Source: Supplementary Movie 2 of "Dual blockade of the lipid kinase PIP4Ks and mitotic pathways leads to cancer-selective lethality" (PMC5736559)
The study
The authors screened small molecules on matched human BJ foreskin fibroblasts, either only immortalised with hTert ("normal") or fully transformed (hTert, small t, shRNAs against p53 and p16, and an inducible active H-RasV12-ER), and asked how one compound, a131, affects each type.

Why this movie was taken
It is one of four time-lapse films of mitotic progression, covering transformed and normal cells, each with DMSO (control) or a131. This one shows transformed BJ cells with a131; the dose is not stated for the film. The single green channel is most likely GFP-histone H2B, which marks chromatin; the paper uses such cells for related fixed images but does not name the marker for the movie. Live imaging at 37 °C, one panel, 67 frames about 15 min apart; the printed acquisition clock runs from about 2 h 02 min to 18 h 32 min. Whether its zero is drug addition is not stated. Scale bar 10 µm.

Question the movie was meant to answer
How do transformed cells and their chromosomes behave through mitosis when a131 is present?

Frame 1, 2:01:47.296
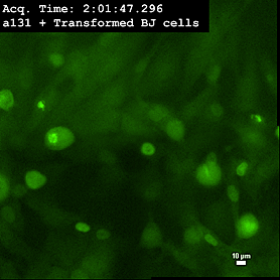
These are human fibroblasts pushed into unscheduled proliferation: hTert maintains their telomeres, small t and loss of p53 and p16 weaken their brakes, and inducible H-RasV12 drives growth. The reporter is probably GFP-histone H2B, so it follows chromatin. In a normal division, chromosomes condense, the nuclear envelope breaks down, and spindle microtubules attach to kinetochores and align the chromosomes. The checkpoint delays anaphase until attachment is complete, usually well under an hour or so in cultured human cells. The film asks whether a131 disturbs that sequence, and whether affected cells arrest, exit without dividing or die.

At this point the population is mixed. Several flat cells are in interphase, with smooth oval nuclei about 15 µm long, including a neighbouring pair near the lower left. One large cell, about 30 µm across, holds a compact, intensely labelled, ring-like chromatin mass off-centre in a diffusely fluorescent body, which fits prometaphase with unaligned chromosomes, though a dying cell remains possible. A plump cell toward the right carries a short bright streak in its diffuse glow, possibly a chromosome plate seen edge-on, with a small pale nucleus of a neighbour touching it. Other plump, evenly glowing bodies are probably rounded cells with soluble or out-of-focus reporter, and their stage is unclear. Two small, irregular, very bright clumps could be mitotic chromosomes or pyknotic chromatin. One frame cannot show arrest or attribute any of this to a131.

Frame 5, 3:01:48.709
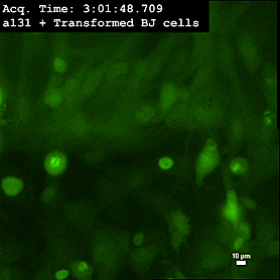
At least one cell enters mitosis in this hour, and none visibly completes it. The small nucleus toward the right of the field had a crisp outline at 2:02. By 2:17 the reporter fills a rounded cell around bright clumped chromatin, so the nuclear envelope has broken down and released unbound reporter. Its chromosomes briefly form a bar at 2:32, resembling an edge-on plate, but are a clump again by 3:02, perhaps because alignment failed or the spindle rotated. The large cell with ring-like chromatin rounds up and keeps a central cluster without anaphase, which strengthens the prometaphase reading. An hour hints at delay, probably an unsatisfied spindle checkpoint, but proves nothing about a131 yet. A third cell near the lower edge now also shows clustered chromatin in a diffuse body.

The plump cell with the streak turns it through 2:46, then elongates with a tail by 3:02 as the streak fades to a faint line. No chromatin separates, so this is either exit from mitosis without division or a surface fold that was never a plate. A second plump cell also elongates without segregating chromatin and was probably not in mitosis. The small bright clumps fade or scatter into specks, favouring dead-cell remnants.

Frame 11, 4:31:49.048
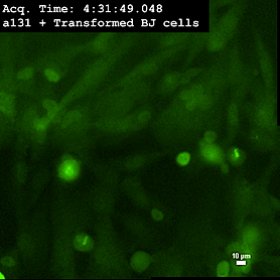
Three cells are now held in mitosis, and two have got their chromosomes into a plate without separating them. In the small cell at the right, rounded since 2:17, the chromatin alternates between bar and clump and is again a short, uneven bar at 4:31, over two hours after envelope breakdown. That probably reflects a plate turning with its spindle, so my earlier failed-alignment option weakens. The lower cell still has an irregular clump at 3:16, gathers it into a bar by 3:31 and keeps that bar an hour later, with fainter chromatin beside it that may be unaligned chromosomes. The large round cell has kept a compact mass, now blurred, for 2.5 hours.

Spindles can therefore move most chromosomes to the equator, yet anaphase is withheld. A few poorly attached kinetochores could keep the checkpoint on and the APC/C off, though attachments are not visible and only the control film can implicate a131.

Beside the right-hand cell, a plump cell rounds, then puts out one rounded lobe on its lower side at 4:16 and 4:31, which could be a bleb. The rounded body on its upper side is the small pale nucleus of a neighbour that has been next to it since the start.

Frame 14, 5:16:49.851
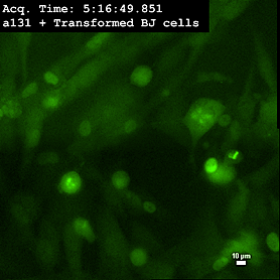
A fourth cell probably enters mitosis while the earlier three remain undivided. The large flat cell right of centre held a pale, multilobed nucleus until 5:01. By 5:16 it has retracted, leaving a tapering tail, and its reporter fills the body around irregular bright chromatin, so the envelope probably broke down within 15 minutes. Its lobed nucleus suggests extra DNA from a previous failed division, though that division was not filmed.

The right-hand cell is three hours past envelope breakdown. Its plate tilts, with fainter chromatin now beside it: probably unaligned chromosomes, or chromosomes leaving a plate that is losing cohesion; early anaphase cannot be excluded. The large round cell's chromatin resolves into several clumps, still unseparated. The lower cell keeps its bar through 5:01 while elongating, then its chromatin blurs, so focus change or exit without division are both possible.

The plump cell is smooth again and its lower lobe has gone, which argues against early death. A bright oval interphase nucleus that has been migrating toward it since the start now overlaps it.

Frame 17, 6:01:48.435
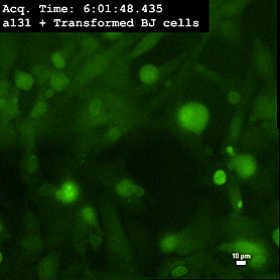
The right-hand cell finally enters anaphase, about three and a half hours after its envelope broke down, but it divides its chromatin unevenly. At 5:31 its plate still has chromatin alongside, and by 5:46 three unequal masses have come apart. Cohesin has therefore probably been cleaved, so the checkpoint was satisfied or slipped. Three masses suggest a tripolar spindle or chromosomes left behind. By 6:01 a small compact clump lies on each side of the plump cell, about 60 µm apart. These may be the daughters' chromatin, but that is a fast separation, so their identity and the third mass's fate are uncertain.

The large cell right of centre becomes a sphere by 5:31, which supports mitotic entry, but its chromatin blurs off-centre without forming a visible plate. The left-hand round cell stays unsegregated at about four hours. The lower cell rounds again by 5:31 with no bar and no second chromatin set, so exit without division becomes more likely, though defocus is not excluded.

The bright oval nucleus that overlapped the plump cell comes clear of it by 6:01 with a crisp edge, so it belongs to a separate interphase cell migrating past.

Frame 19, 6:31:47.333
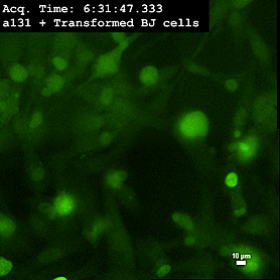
The right-hand cell's apparent daughters are leaving mitosis and probably rebuilding nuclei, which strengthens their identification. The lower one's compact chromatin broadens and pales by 6:16, then becomes a two-lobed body about 12 µm across at one end of an elongated cell. The upper clump fades to a rounder body roughly half that width. As Cdk1 activity falls, chromatin decondenses and envelopes reform; lobing and unequal sizes fit chromosome missegregation, although focus also affects apparent size. The third mass is not traceable. The plump cell gains a bright, irregular focus by 6:31, which could be its own condensing chromatin or overlapping material.

The left-hand round cell remains unsegregated at about four and a half hours, and the large sphere still shows no plate, so exit has been individual, not synchronous. Near the top, a spindle-shaped cell contracts into a thick body with a long process; without visible condensed chromatin, migration is as plausible as mitotic entry.

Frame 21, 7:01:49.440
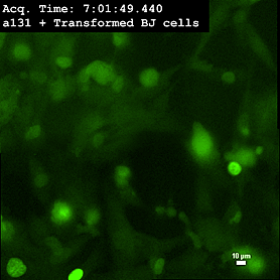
The large sphere right of centre loses its rounded form without visibly separating its chromosomes. It bulges at one end by 6:46 and is a tapered teardrop by 7:01, still with diffuse reporter and no plate. After under two hours of rounding, this could be exit without division, but with no chromatin resolved, it weakens my mitotic-entry reading. The left-hand round cell still holds one unsegregated mass after five hours, consistent with persistent checkpoint arrest.

The plump cell's bright focus fades by 7:01 as the cell spreads, so chromosome condensation is now less likely. Small round bodies beside it may be blebs or debris. The adjacent bright nucleus becomes rounder and mottled, either interphase heterochromatin or early condensation.

Near the lower centre, an oval nucleus gives way within 15 minutes to a string of small bodies and a thin strand. Nuclear fragmentation in a dying cell is possible, but the pieces are not dense, so a lobed nucleus stretched by migration also fits. The lower presumed daughter nucleus remains irregular.

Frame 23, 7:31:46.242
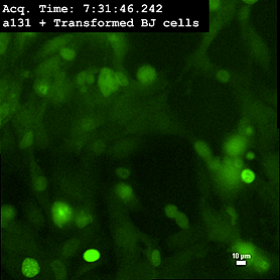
One more cell probably enters mitosis while the long-arrested one stays blocked. In the crowded upper left, a wavy, bright strand of condensed chromatin appears by 7:16 and becomes a small ring in a faint round body by 7:31. That fits prometaphase chromosomes around a spindle seen end-on, although the cell's earlier nucleus cannot be traced with confidence. The left-hand round cell keeps one irregular, unsegregated mass at about five and a half hours.

Elsewhere, the string of small bodies draws back into a smooth two-lobed nucleus, so I now discard fragmentation: a deformable or lobed nucleus was probably stretched as its cell moved. The teardrop cell spreads toward its neighbours, with an oval body, possibly its nucleus, at one end and no visible segregation; exit without division and mere shape change both remain possible. The bright mottled nucleus keeps its crisp edge, favouring interphase. The lower presumed daughter nucleus stays narrow and lobed.

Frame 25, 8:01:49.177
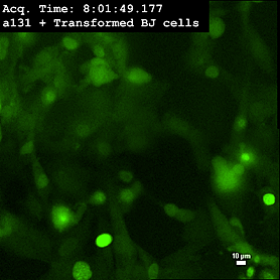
No new mitosis is convincing in this half hour, and the earlier ones still do not divide. The upper-left ring opens into uneven clumps, then becomes a single blurred mass without segregating, which supports prometaphase. The left-hand round cell keeps its mass after six hours, still consistent with checkpoint arrest.

Among the crowded cells at the right, a bright focus sits in a diffuse halo at 7:46 and 8:01. It is probably not a cell condensing its chromosomes: a separate small round body, about 7 µm across, lay beside the plump cell at 7:31 and now overlaps its glow, which adds to its brightness. That body is more likely a pyknotic fragment or an undersized nucleus, possibly from the uneven separation at 5:46.

The teardrop cell gathers itself again without condensed chromatin, so shape change now seems likelier than mitotic exit. At the lower right edge, a plump body spreads as small, compact, unequal bodies appear nearby; these could be nuclear fragments from death or micronuclei, but their origin is not traceable. The presumed daughter nucleus stays hooked and lobed. The bright mottled nucleus travels over 30 µm with its crisp edge intact, reinforcing interphase.

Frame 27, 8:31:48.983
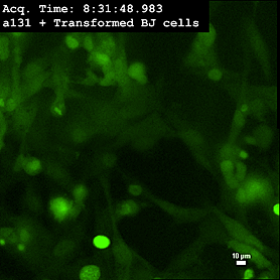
The crowded upper-left cell now gathers its chromosomes at the spindle equator: the blurred mass still present at 8:16 becomes a bar about 9 µm long in a rounded body by 8:31. That fits a metaphase plate seen edge-on, over an hour after condensed chromatin appeared, and shows that this spindle can still align most chromosomes. The left-hand round cell remains unsegregated after six and a half hours.

At the right, the diffuse halo moves off the compact body, which is left small and dimmer, so the glow belonged to a neighbour and the body is probably pyknotic chromatin or an undersized nucleus. Next to it, a pale, horseshoe-shaped nucleus emerges as the plump body shifts away, consistent with a lobed interphase nucleus or overlapping nuclei.

A spindle-shaped cell at the left rounds up around brighter, uneven chromatin, possibly entering mitosis. At the lower left edge, two compact bodies about 20 µm apart could be separating chromosomes or apoptotic fragments; no preceding plate was visible.

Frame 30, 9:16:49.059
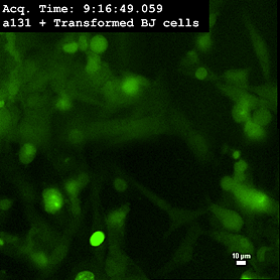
The left-hand round cell is still in mitosis after more than seven hours, but its chromatin and surface are changing. Its blurred mass resolves by 8:46 into a bright focus, with a second about 8 µm away by 9:16, and its outline turns knobbly. Both foci lie in one undivided body, so they are more likely separate chromosome clumps than anaphase sets. The surface could reflect cortical blebbing, an early sign of death during arrest, though it has not fragmented.

The upper-left cell keeps its plate at 8:46 as it turns, then its chromatin blurs without a resolved separation, leaving its outcome open.

At the right, an elongated cell appears to round up by 9:01 and shows a small bright focus by 9:16, possibly mitotic entry, but cells overlap there. The rounded cell at the left holds uneven chromatin without a plate, so its entry remains unproven. The two lower-left bodies do not develop into traceable daughter nuclei, which weakens the anaphase option.

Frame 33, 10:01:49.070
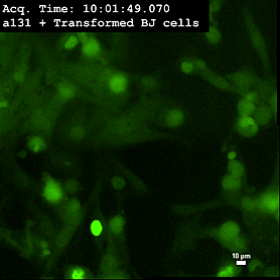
Mitotic entry continues, while the longest-arrested cell deteriorates without dividing. After nearly eight hours, the left-hand round cell loses its distinct chromatin foci: both are still present at 9:31, then blur as the cell tapers at 9:46, and by 10:01 it is ragged with a lobe at one end. No daughter sets separate. This strengthens death in mitosis, probably with cortical blebbing, but slippage is possible because focus loss could mimic decondensation.

The rounded cell above it keeps a short tail at 9:31, is spherical by 9:46, and holds a short, forked bright strand by 10:01, so its mitotic entry is now likely. At the bottom edge, a crisp mottled nucleus gives way to bright clumps within a diffuse body, which fits envelope breakdown.

In the right-hand cluster, my earlier bright-focus candidate fades, weakening its mitotic reading. Its lower neighbour instead rounds up and shows curved, bright chromatin, possibly prometaphase. Two other rounding cells, lower right and centre, show no resolved chromosomes.

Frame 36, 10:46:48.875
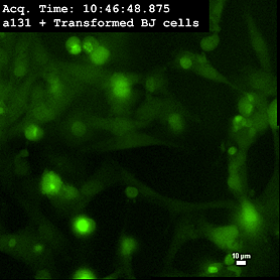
Mitotic entry still outpaces division. Below the long-arrested cell, a spindle-shaped cell with an intensely labelled oval nucleus retracts beside it by 10:16 and is round by 10:31; by 10:46 the chromatin is a compact core in a glowing body. Condensation followed by envelope breakdown fits, although pyknosis is possible because the core is saturated. Near the top, the left of two adjacent cells loses its crisp nucleus between 10:01 and 10:16, and by 10:31 the right one also holds clumped, granular chromatin, so both have probably just entered mitosis, though unequal daughters cannot be excluded.

The rounded cell at the left turns its forked strand into a bar, supporting chromosome congression, and shows no anaphase after 45 minutes. The long-arrested cell, near nine hours, regains one bright focus in a ragged, unfragmented body; its loss at 10:01 was probably defocus, weakening slippage.

At the lower left edge, a flat cell may be dividing late: clumped chromatin at 10:01 becomes two compact bodies about 19 µm apart at 10:16 and 28 µm at 10:31, in one continuous cytoplasm, and one pales by 10:46 as a re-forming nucleus would. No plate preceded them, so separate fragments remain possible. In the right-hand cluster, the curved chromatin becomes several rounded bodies as the cell loses its spherical shape, which suggests exit into a micronucleated state or apoptotic fragmentation.

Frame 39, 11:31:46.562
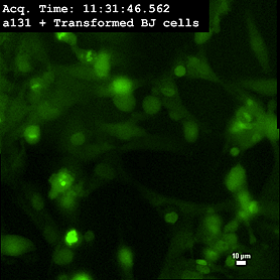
Chromosome alignment now succeeds in several cells. Near the top, the right-hand of the two early mitotic bodies draws its granular chromatin into a crisp plate by 11:16, which rules out my unequal-daughters option; by 11:31 the chromatin looks doubled, so this is either early anaphase or a plate tilting or loosening. In the right-hand cluster, a round cell forms a bar by 11:01 that is loop-like or doubled by 11:31, probably a turning plate. The rounded cell at the left keeps its bar after 90 minutes without anaphase. In the upper left, a compact chromatin mass sharpens at 11:01 and becomes a short bar by 11:31; this is probably the cell that entered near 7:16 coming back into focus, still undivided after more than four hours. Spindle assembly therefore still works, but the delay persists.

The intensely labelled cell drifts, and its core resolves into a knobbly mass in a faint body, favouring clumped mitotic chromosomes over smooth pyknotic chromatin. The long-arrested cell, past nine hours, grows more ragged around two or three foci, consistent with blebbing during arrest. At the lower right, a plump cell gives way to a cluster of pale rounded bodies: fragmentation, multilobed nuclei or overlapping cells.

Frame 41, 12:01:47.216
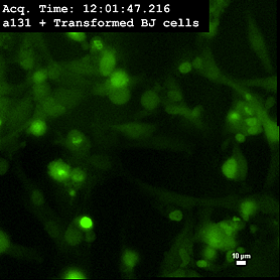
Another flat cell enters mitosis abruptly, while the cells already arrested still do not divide. Between the left-hand arrested cells, a smooth, pale interphase nucleus becomes twisted bright strands in a diffusely labelled body by 11:46. Condensation and envelope breakdown therefore fell within about 15 minutes, and by 12:01 the cell has rounded around a short, bent bar, suggesting early congression.

Near the top, the doubled chromatin stays together as an irregular plate, then a ring, so I drop early anaphase: the plate probably tilted or loosened. The left-hand cell that held a bar shows only a blurred mass, without separating sets, after two hours.

The intensely labelled cell's chromatin looks smoother at 12:01, but the mass keeps the same size, about 12 µm across. Its interphase nucleus was already saturated too, so a smooth outline cannot tell clumped mitotic chromosomes from pyknosis; it has not divided. The longest-arrested cell, near ten hours, keeps a central focus; rounded bodies beside it could be shed fragments or a contracting, blebbing neighbour.

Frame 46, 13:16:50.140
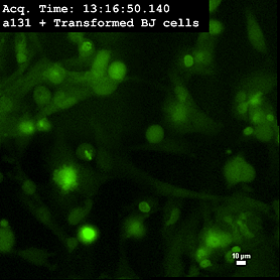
One delayed mitosis now ends in an apparently clean division. The rounded cell at the left, mitotic since about 10:00, shows a sharp plate again at 12:46 and 13:01; by 13:16 two similar bodies lie about 18 µm apart along the axis perpendicular to it. Chromosome separation and probably cytokinesis took under 15 minutes, after more than three hours of delay. Its checkpoint was therefore probably satisfied, or slipped, late, while the machinery downstream still worked.

Its neighbours remain blocked. The cell that entered at 11:46 aligns a bar by 12:16, but this loosens into an irregular clump from 12:46, suggesting plate tilt or loss of alignment. The uppermost cell goes from a crisp plate at 13:01 back to a ring, probably spindle rotation.

The longest-arrested cell, past eleven hours, keeps a bar-like focus until 12:46, then loses its definition as the outline becomes knobbly all round. The adjacent bodies merge into it, favouring attached blebs over shed fragments. The intensely labelled cell keeps one undivided core of unchanged size as a neighbouring lobe comes and goes, so mitotic arrest and death both stay open.

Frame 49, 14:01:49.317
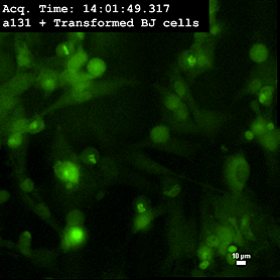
Two more cells enter mitosis while earlier arrivals stay held. Above centre and at the lower centre, compact nuclei keep crisp rims until 13:46; by 14:01 each has become bright clumps in a diffusely labelled body, so both envelopes probably broke down within 15 minutes.

The uppermost cell regains a sharp plate after over three hours without anaphase, supporting spindle rotation. The cell that entered at 11:46 splits its clump into short parallel bars by 13:46, but they do not move apart, fitting a disordered plate or cohesion fatigue better than normal anaphase.

I called the left-hand division clean too soon: its presumed daughters lie farther apart, but one still holds compact chromatin in a round, diffuse body, so delayed exit or a mistaken pairing is possible. The longest-arrested cell, near twelve hours, regains a focus and smooths partly, indicating reversible blebbing rather than completed fragmentation. At the right, a plump cell shows an oval, probably its nucleus, dimmer than its cytoplasm, so diffuse reporter alone does not prove mitosis.

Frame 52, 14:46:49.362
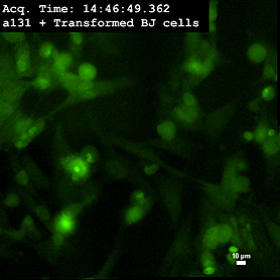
The cells blocked in mitosis are losing chromosome order rather than reaching anaphase. In the cell that entered at 11:46, the paired bars form a crossed mass by 14:16 and scattered clumps by 14:46, three hours in. That fits chromosomes or prematurely parted chromatids leaving the equator under continued spindle pull, although plate tilt could contribute. The lower-centre entrant rearranges from clumps into strands without a stable plate in 45 minutes, supporting prometaphase. The uppermost cell keeps its plate at 14:16, then blurs without resolved separation.

At the left, the presumed daughter with compact chromatin flattens by 14:31 and shares an elongated outline with its partner, now holding a row of small rounded bodies. This favours delayed exit with micronucleated or lobed nuclei, and possibly failed cytokinesis, so my "clean division" looks wrong if the pairing is right.

The longest-arrested cell keeps a compact focus in a ragged body after over twelve hours, still without visible fragmentation. The plump cell at the right becomes lobed without visible condensed chromatin, probably an interphase shape change.

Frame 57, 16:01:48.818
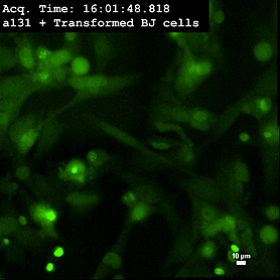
Three long-delayed mitoses still produce no separated daughters, and one looks increasingly like death. The longest-arrested cell, near fourteen hours, shows two or three compact foci from 15:01 to 15:46, then one by 16:01. They may have converged or left focus, but they never move apart as matched sets. Small granules now surround its margin, suggesting blebs or shed fragments, although the main body remains intact. The uppermost cell, now in the upper-left crowd and mitotic since about 10:30, blurs and then resolves into granular, undivided chromatin by 16:01, more than five hours in.

The cell that entered at 11:46 regains a short bar at 15:16, so its earlier scattering was partly reversible and its spindle probably still moves chromosomes. By 15:46 the bar is a loop, then a rounded, clumpy body as the cell broadens. This fits a tilted plate or beginning slippage with nuclear reassembly. The lower-centre entrant has no stable plate after two hours; its chromatin looks doubled from 15:46.

Beneath the intensely labelled cell, two very bright compact bodies appear in one diffuse halo by 15:16, and by 15:46 there are two touching and one apart. Late, unequal chromosome separation fits at least as well as pyknotic debris; their source was not in view before. Near centre, another cell flattens around a crisp oval nucleus, consistent with interphase.

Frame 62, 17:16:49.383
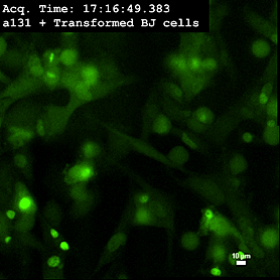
Chromosome alignment still works, but these spindles do not progress to anaphase. In the upper-left crowd, two adjacent rounded cells gather clumped chromatin into bars by 16:31. The upper one is the cell mitotic since about 10:30, so it has regained a plate after six hours; the lower one has probably been in mitosis at least since 11:00, perhaps since the 7:16 entry. Both are undivided at 17:16, and the upper bar has turned, as a plate does when its spindle rotates. Near centre, the cell I called interphase loses its crisp nuclear outline by 17:16, rounding around an irregular bright focus that suggests mitotic entry.

The longest-arrested cell, past fifteen hours, keeps one main focus, now nearer one side, in a ragged body that has not come apart. The 11:46 entrant still holds a lumpy ring, then blurs, so arrest and slippage both remain possible.

At the lower right, a bright, compact ring of chromatin appears by 17:01 in a contracted cell with a knobbly edge, probably early death, though mitotic condensation is possible.

The dense lower-left bodies now look like unequal nuclei after a faulty mitotic exit. One broadens, pales and becomes mottled inside a crisp edge, with a small pale satellite beside it, as a nucleus does when it decondenses next to a micronucleus. The other two stay compact and move about 17 µm apart in a shared faint cytoplasm, so small nuclei and pyknosis both fit those.

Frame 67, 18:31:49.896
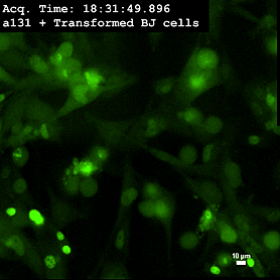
The longest-arrested cell now appears to die in mitosis after more than sixteen hours without visibly separating its chromosomes. By 17:31 one side of its body has broken into a cluster of small rounded bodies around a compact focus, and it does not recover by 18:31. That fits apoptotic blebbing and fragmentation, so my reading of reversible blebbing no longer holds, though caspase activity is not shown. The lower-right cell with the compact chromatin ring also contracts amid scattered granules, favouring death over mitotic condensation. In the upper-left crowd, a large smooth rounded cell breaks into bright knobs at 17:46 and stays knobbly, probably blebbing; a second, dimmer one lobes at the same time but is two smooth bodies by 18:16.

Next to them, the two cells with bars keep them, foreshortened but undivided, to the end: about eight hours in mitosis for the upper one and at least seven and a half, probably, for the lower. Entry still continues: at the left, a pale nucleus becomes clumped bright chromatin in a diffuse body by 18:16. The intensely labelled core lengthens into two touching, unequal lobes; saturation leaves pyknotic fragmentation, a lobed nucleus and overlap all possible. The mottled lower-left nucleus keeps its crisp edge, supporting nuclear re-formation.

Overall, these cells enter mitosis and often align chromosomes, but rarely divide visibly. The control films must show whether a131 causes this.

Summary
Dividing cells hold back anaphase until the spindle checkpoint is satisfied; cohesin is then cleaved and chromatids part. Transformed fibroblasts, followed through a probable histone reporter, keep entering mitosis individually (about 2:17, 7:16, 10:16 to 10:31, 11:46, 14:01 and 18:16), with condensation and envelope breakdown often falling within one 15-minute interval. Several align chromosomes into bars or rings, so their spindles can still congress chromosomes, but anaphase is late or unseen. One cell separates three unequal masses at 5:46, about 3.5 hours after envelope breakdown, and its presumed daughter rebuilds a lobed nucleus. Another separates at 13:16 after more than three hours, but its presumed daughters later share an outline containing small nuclear bodies. The uppermost cell, mitotic by 10:31, forms, loses and regains its plate and is still undivided at 18:31, eight hours later; the cell beside it is probably held at least as long. The longest-arrested cell, probably in mitosis from the first frame, blebs from about 9:16 and fragments from 17:31. Other cells stay in interphase, migrating or changing shape.

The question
With a131 present, transformed cells condense and often align chromosomes, then remain in mitosis for hours. The traceable outcomes are late, apparently abnormal segregation (5:31 to 6:31; 12:46 to 14:46), arrest to the end of the film (10:31 to 18:31) and probable death during arrest (2:01, 9:16, 13:16, 17:31 to 18:31).

The companion films support an effect of a131 that is stronger in transformed cells. In the DMSO film of transformed cells, a nucleus intact at 3:47 is a plate at 4:02 and two equal sets at 4:17, and other plates separate within about half an hour. With a131, three normal cells separate into two sets about 45 to 75 minutes after condensing; normal cells in DMSO take about 15 to 45 minutes. Few divisions could be timed and the DMSO films are shorter, so this is not a measure of frequency. Persistent checkpoint activity is the likeliest cause of the delay, but neither attachments nor checkpoint proteins are labelled. Overlap, focus and field edges leave many fates open.

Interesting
First, plates lose and regain order: the 11:46 entrant goes from bar to paired bars, scattered clumps and bar again by 15:16, and the uppermost cell does much the same over eight hours. In other human cells, prolonging metaphase by several different means eventually scatters chromosomes as cohesion is lost (PMC3149067), but regaining a plate fits unstable attachments or a turning spindle better. I am fairly sure of the rearrangement, not its cause. Three-dimensional imaging with labelled kinetochores and tubulin, plus chromosome spreads, would separate these.

Second, time in mitosis varies from about 3.5 to over 16 hours, with exit, continued arrest or death as endpoints. In other arrested cell lines, slow cyclin B1 loss and death signalling compete independently to decide fate (PMC3006339). The variation is fairly secure; that mechanism is a guess here. Cyclin B1 and caspase reporters, with MCL1 manipulation, could test it.

Third, exit may leave unequal nuclei. Besides the three masses at 5:46, three bright bodies near the lower left edge appear by 15:46, and by 17:16 one has become a mottled nucleus with a small satellite while two stay compact. Multipolar spindles or lagging chromosomes could produce this, but the preceding mitosis was out of view, so my confidence is low to moderate. Labelled centrosomes and lamin, with longer lineage tracking, would help.

